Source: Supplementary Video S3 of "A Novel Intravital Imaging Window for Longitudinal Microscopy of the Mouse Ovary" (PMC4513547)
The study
The authors build a titanium and glass window that holds the ovary of a living, anaesthetised mouse under a coverslip, and use it to image the normal ovary and human tumour cells placed beside it.

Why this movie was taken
It is part of the tumour experiments. Human ovarian carcinoma ES-2 cells expressing a fluorescent protein (eGFP or tdTomato; which one is not stated for this movie) were transplanted to the ovary of nude mice and filmed by two-photon microscopy at the edge of the ovary. By the paper's colour scheme, cyan is the tumour cells and yellow is collagen, seen by second harmonic generation without a stain. Single panel; each frame is a shaded maximum intensity projection of a z-stack, deconvolved and bleach-corrected. The printed clock, apparently h:mm:ss, runs from 0:00:00 to 2:00:50, with about 30 distinct frames. Scale bar 50 µm. Two white arrows stay at fixed positions; their meaning is not given. The day after transplantation is not stated.

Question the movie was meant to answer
How do tumour cells next to the ovary behave over about two hours, singly or in groups, in relation to each other and to the collagen?

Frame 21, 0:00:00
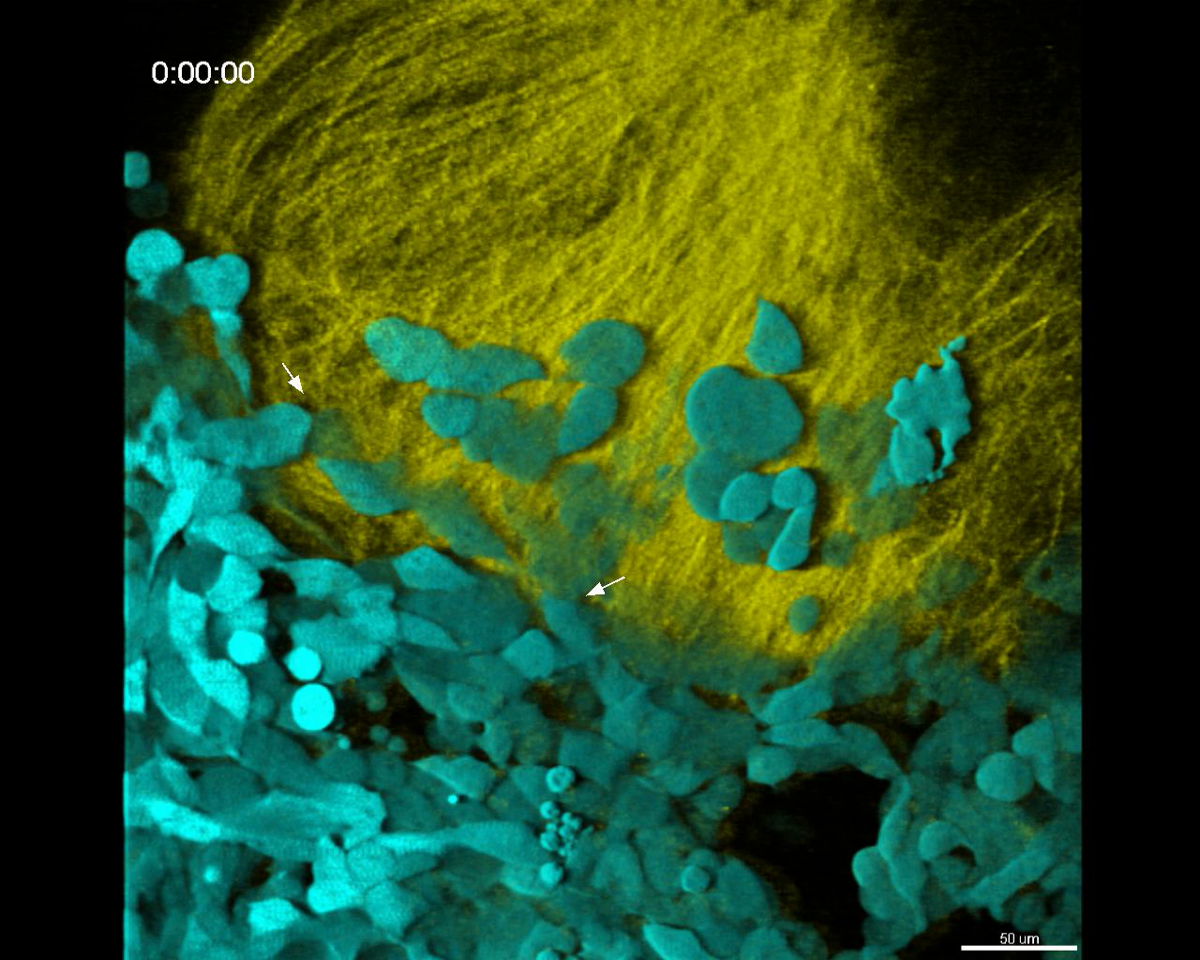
Human ES-2 ovarian carcinoma cells have formed a dense colony against the edge of a living mouse ovary, and the movie, whose title card speaks of invasion into the ovary, asks how they move there, singly or together. The ovary's collagen, seen by second harmonic generation, forms long, curving bundles, probably the tunica albuginea and outer stroma. An unlabelled, single-layered surface epithelium normally covers this layer, so the frame cannot show whether it is intact. In other work, ovarian carcinoma cells attach to such matrix through integrins and pull themselves along by actomyosin contraction, or travel as cohesive groups.

At the start, the tumour is already established and mixed in form. Most cells are packed together beside the collagen, many of them spindle-shaped or polygonal, with unlabelled gaps between some. Ahead of this mass, smooth, rounded cells lie over the collagen in small clusters, while one has a ragged, lobed outline that suggests active protrusion or, alternatively, damage. Between the arrows, elongated cells lie in a loose oblique file along the colony's margin, a possible migrating stream. Bright spheres within the mass may be cells rounded for division or dying, and a knot of tiny spheres resembles apoptotic debris. Because depth is projected, overlap with collagen does not prove invasion, and one frame cannot show movement.

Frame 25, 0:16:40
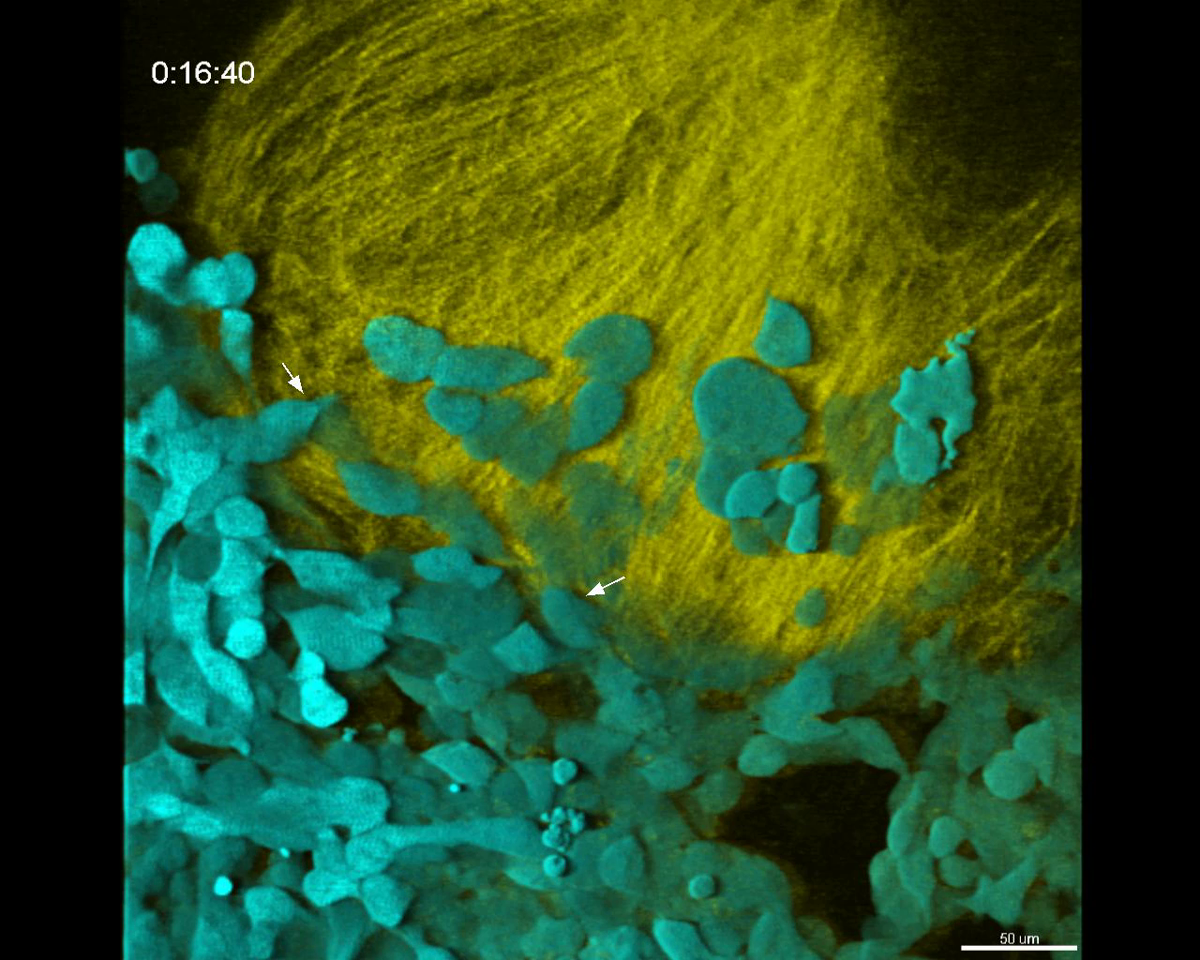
The tumour cells at the colony's margin are changing shape one by one while the colony as a whole stays in place. Beside the upper arrow, the blunt end of one cell draws out into a tapered tip toward the file between the arrows. The next cell in that file pulls in its rear by several micrometres, beyond the slight shift shared by the whole field. Extension in front and retraction behind fit slow, actomyosin-driven crawling, but 17 minutes is too short to show a stream.

Just behind the file, a spindle-shaped cell pulls in its ends and becomes a smooth dome about 20 µm across. Cells round up this way on entering mitosis (PMC7063569), but partial loss of adhesion rounds interphase cells too (PMC10165398), so shape alone does not decide. Deeper in the mass, the largest bright sphere holds its shape for several minutes and then becomes lopsided against its smaller neighbour. The two were already separate, so this is not one cell dividing; respreading or deformation during death are both possible.

The clusters over the collagen hardly move relative to it. The ragged cell keeps the same lobes, which argues against active protrusion and makes damage or confinement likelier.

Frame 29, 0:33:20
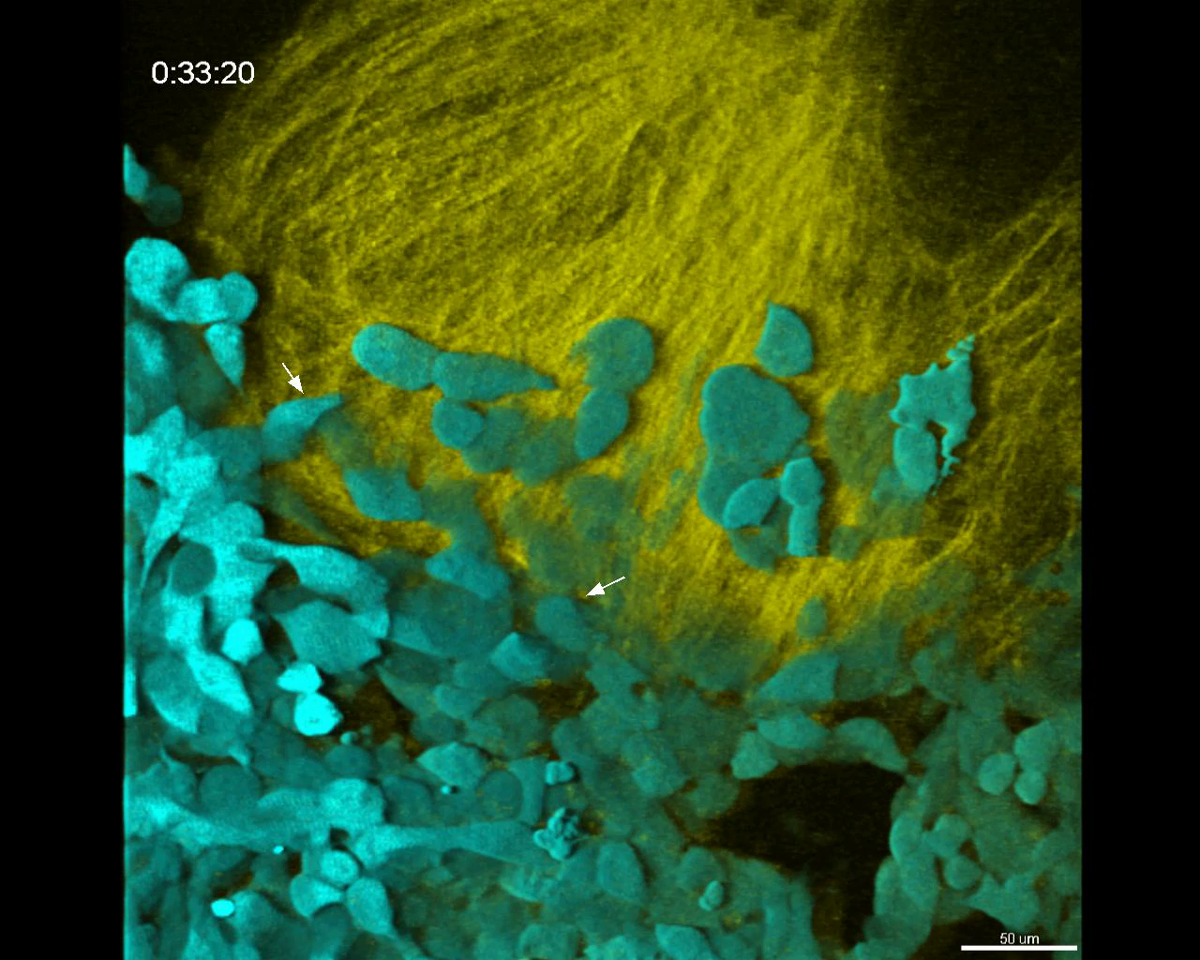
The colony's margin keeps remodelling cell by cell, and one cell elsewhere in the mass very probably divides. The cell beside the upper arrow gradually draws its rear away from its bright neighbour by several micrometres while its tapered tip thickens but barely advances. This fits actomyosin contraction of the cell body toward an anchored front. The next cell in the file broadens, and the one beside the lower arrow shortens, so there is still no coordinated stream.

Beyond the dark gap in the mass, a spherical cell about 24 µm across keeps its shape until 0:16:40, widens and becomes notched at 0:20:50, and by 0:25 is two separate rounded bodies about 15 µm across, which persist. A furrow that splits a sphere within one or two frames suits cytokinesis; without a DNA marker, overlap in depth is the remaining alternative.

The clusters over the collagen stay in place but are not inert: one joined pair steadily lengthens at both ends by nearly 10 µm in total, probably by spreading or stretching. The ragged cell keeps its lobes. In the presumed apoptotic knot, the spheres regroup, and a nearby one becomes two-lobed, as blebbing or fragmentation could produce.

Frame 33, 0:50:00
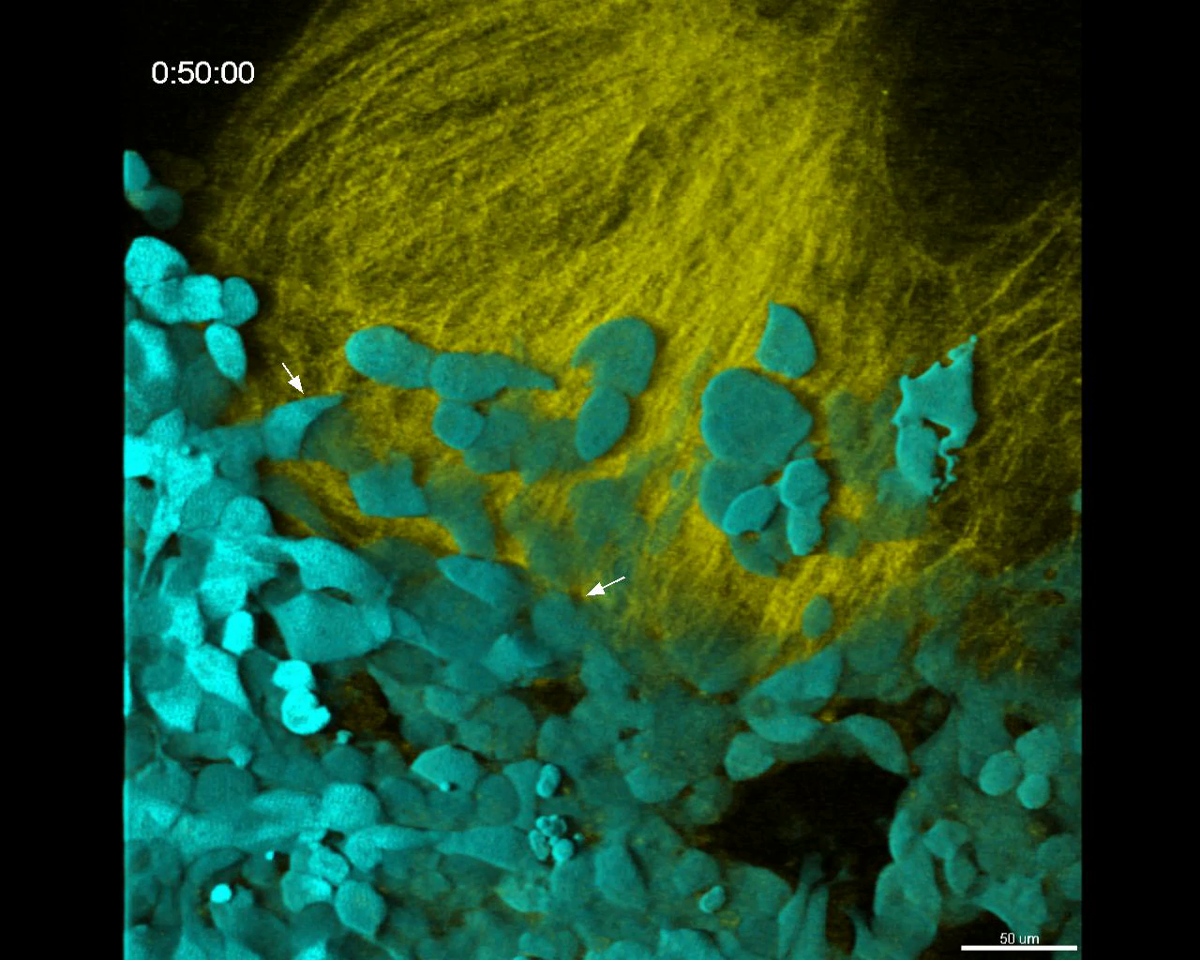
The margin is still remodelling cell by cell, and the clearest step now is polarisation of the file's third cell. Blunt at first, it draws out progressively into a spindle aligned with the file and pointing toward the lower arrow. Its neighbour nearer the upper arrow instead becomes four-cornered, as a cell pulled between several adhesions might. The cell beside the upper arrow hollows along its underside while its tip stays put, which fits contraction against a fixed anchor. Alignment is thus emerging without shared advance.

At the large dark gap, two neighbouring tumour cells push slender, fray-tipped processes side by side into the open space, and by 0:50 a third points in from beside them. Such narrow, directed extensions fit actin-driven protrusion into an area of low resistance, though what fills the gap is unlabelled.

Over the collagen, the joined pair lengthens only slightly. The ragged cell's jagged flank gradually straightens, filling in toward a triangle, so my earlier view of it as fixed needs softening: it may be alive and slowly spreading, although passive deformation remains possible.

Within the mass, the largest bright sphere rounds up again, then abruptly gains a notch by 0:41:40 that persists, making dying likelier than respreading.

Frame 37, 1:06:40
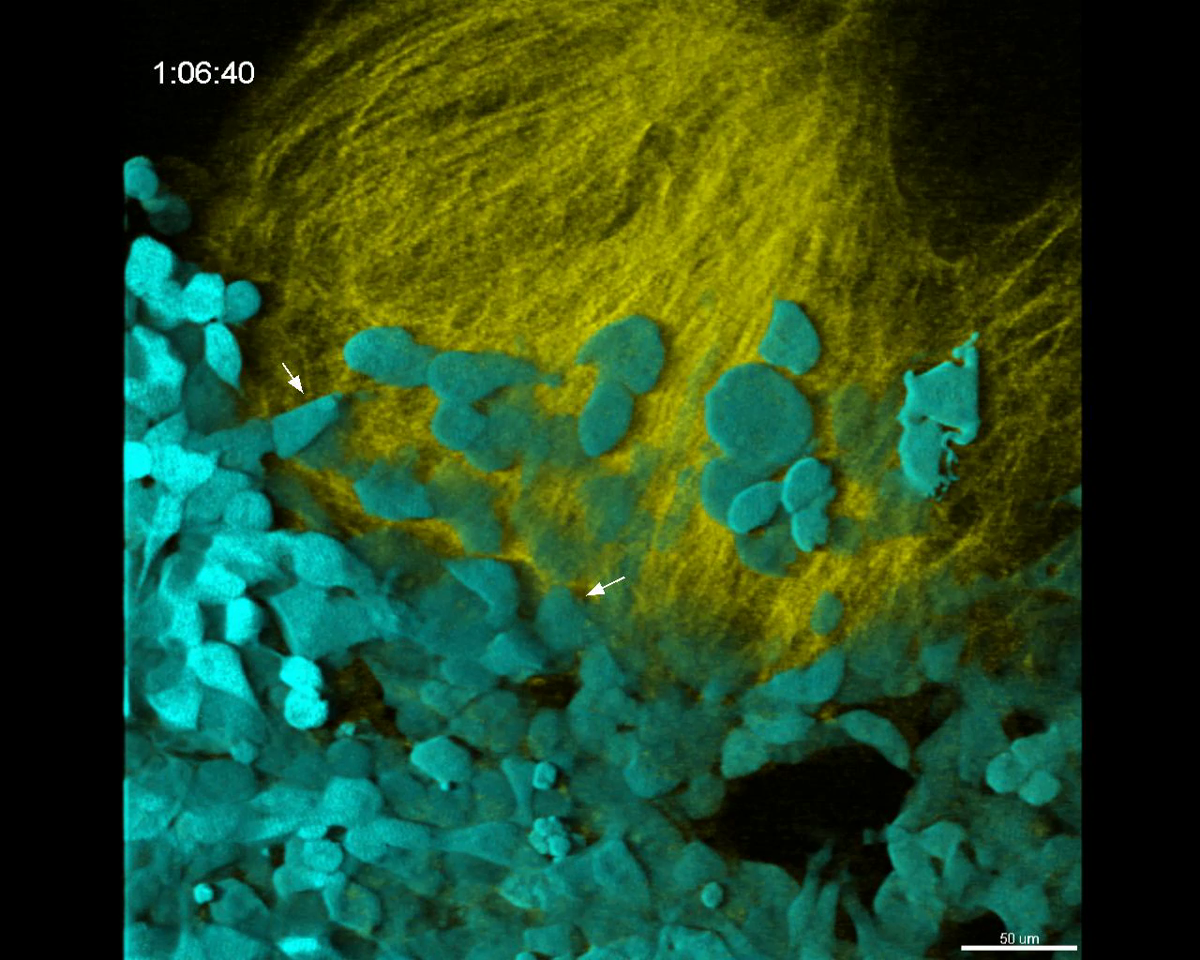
The marginal cells keep reshaping without marching forward, and their brief alignment is not stable. The cell beside the upper arrow blunts its tapered tip and straightens its hollowed underside into a compact wedge, suggesting that tension along the front eased or an adhesion let go. The next cell steadily withdraws its upper corner and lengthens along the file, as if selecting one axis. The third loses its spindle shape, broadens and bends into a hook, so the alignment I noted earlier was transient. These out-of-step changes fit individual adhesion and contraction better than a stream.

Just behind the file, the cell that had rounded by 0:16:40 is still a dome, and a darker bar now appears across it: oblique at 0:58, then upright by 1:02. A metaphase plate would exclude a cytoplasmic fluorescent protein in this way, so the cell is probably in mitosis, although the bar is only about 10% darker than its flanks.

Over the collagen, the largest body changes from heart-shaped to nearly circular after 0:54. Rising cortical tension, as in mitotic rounding, or swelling could do this; at about 45 µm across, it may be a giant cell or a fused group. The ragged cell becomes squarer while its upper point thins into a strand.

The bright sphere's notch fills in gradually, so it was weaker evidence of dying than I suggested.

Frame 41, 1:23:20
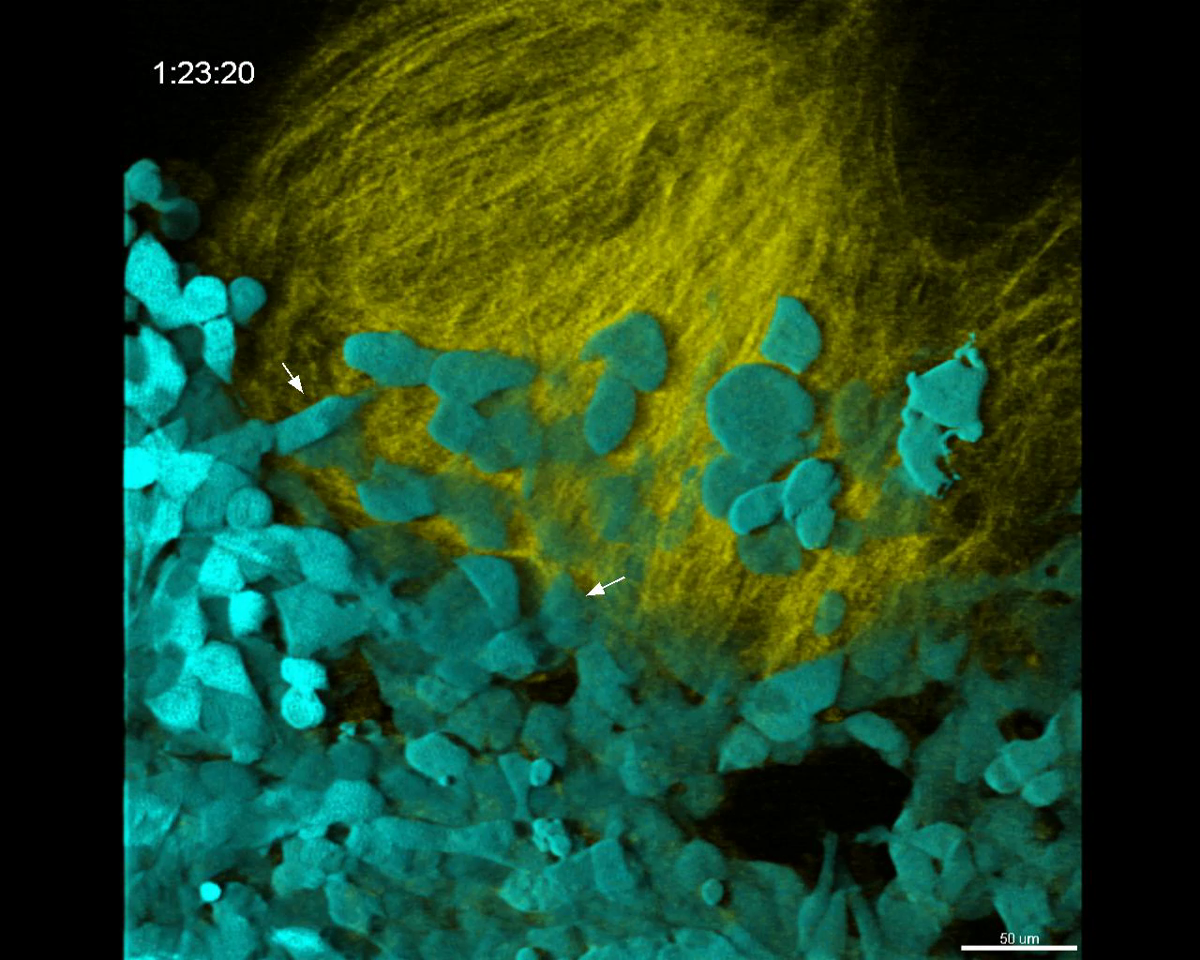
The cell beside the upper arrow protrudes again in the direction it had abandoned, so its compact wedge now looks like a pause in a cycle of extension and retraction rather than lost polarity. Its front lengthens by about 10 µm, along a faint process already visible ahead of it, while its body narrows and its rear barely moves. Actin-driven protrusion before rear release would explain this; the cell stretches more than it travels. The other file cells change little, so the stream remains unsupported.

Just behind the file, the rounded cell keeps its central dark bar at the same angle, as a cell waiting in metaphase would.

Around the dark gap in the mass, one bordering cell broadens as the crescent-shaped cell beside it shortens, and a slender process on the opposite side reaches farther into the space, its neighbours converging at its base. Neighbours thus exchange coverage of the gap without closing it.

Over the collagen, the joined pair abruptly draws in the pointed end it had extended, by roughly 10 µm near 1:15, so its spreading was reversible. The largest body stays nearly circular and undivided, which neither establishes nor excludes mitosis. The ragged cell's main lobe becomes smoother and fuller, keeping slow spreading, swelling or passive deformation possible.

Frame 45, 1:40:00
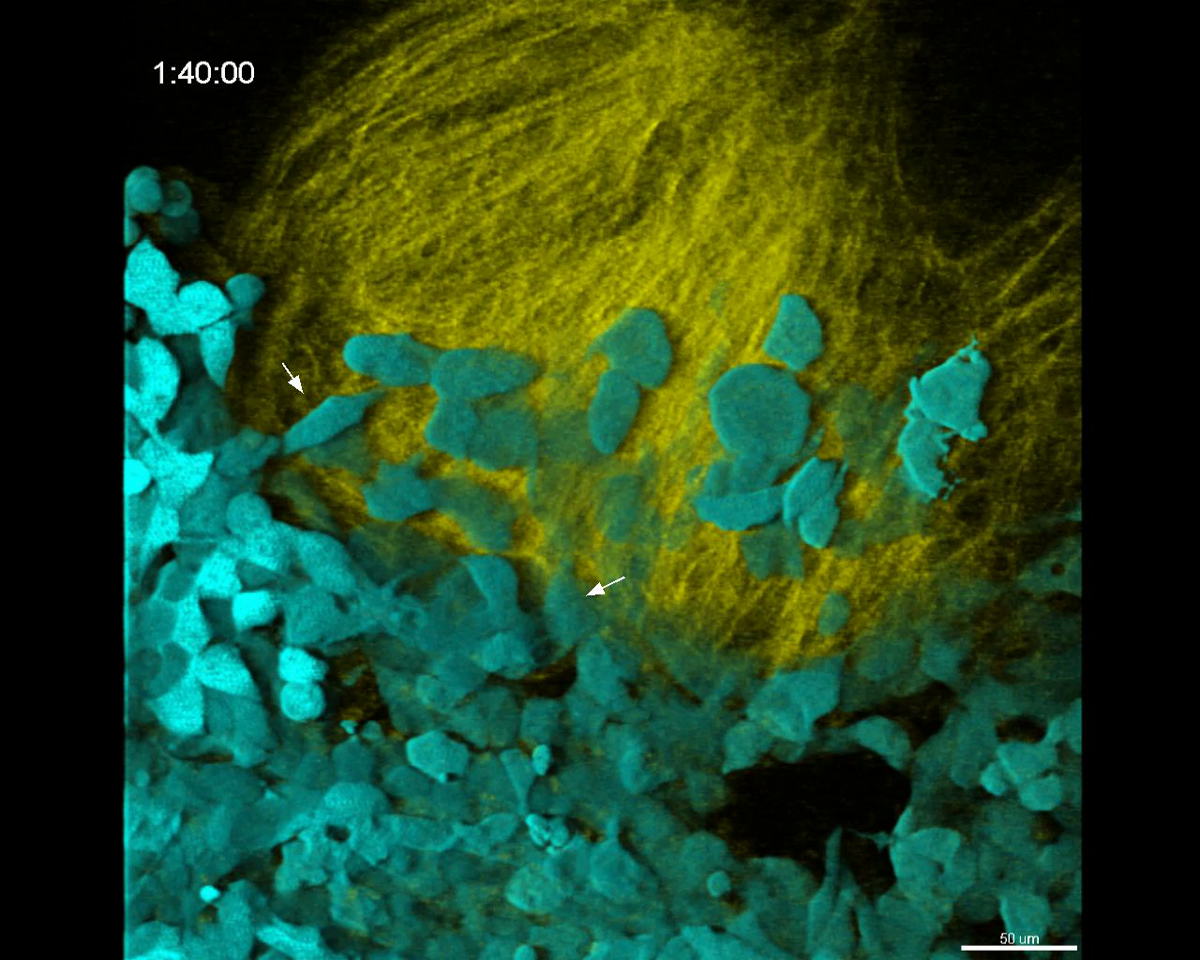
The cell beside the upper arrow begins to bring its rear along, the step its earlier stretching lacked. Its blunt back narrows to a point and draws forward by about 3 µm, while its front advances slightly and its body becomes a spindle. Rear contraction with weakening adhesion would explain this, though the collagen beneath shifts nearly 2 µm the same way, so the net step is very small. From about 1:27 its thin leading process reaches the outline of the joined pair over the collagen, a possible contact that the projection cannot prove. The cell behind it shrinks back into a knobbly lump joined by a thin neck, so it is not following. The next cell in the file instead sprouts several short points, probing in several directions. Neighbours therefore remain out of step.

Just behind the file, the rounded cell's dark bar stays until about 1:36 and is no longer distinct at 1:40, as would fit chromosomes leaving the plate, though it has not yet lengthened.

Over the collagen, an oval cell below the largest body lengthens from about 25 to nearly 40 µm, mostly after 1:31, away from its neighbour. Spreading is likely, although overlap with the cell beneath blurs its outline. The largest body loses its circular outline and becomes angular without dividing, which weakens my suggestion of mitotic rounding; shifting cortical tension or contact with neighbours remains possible.

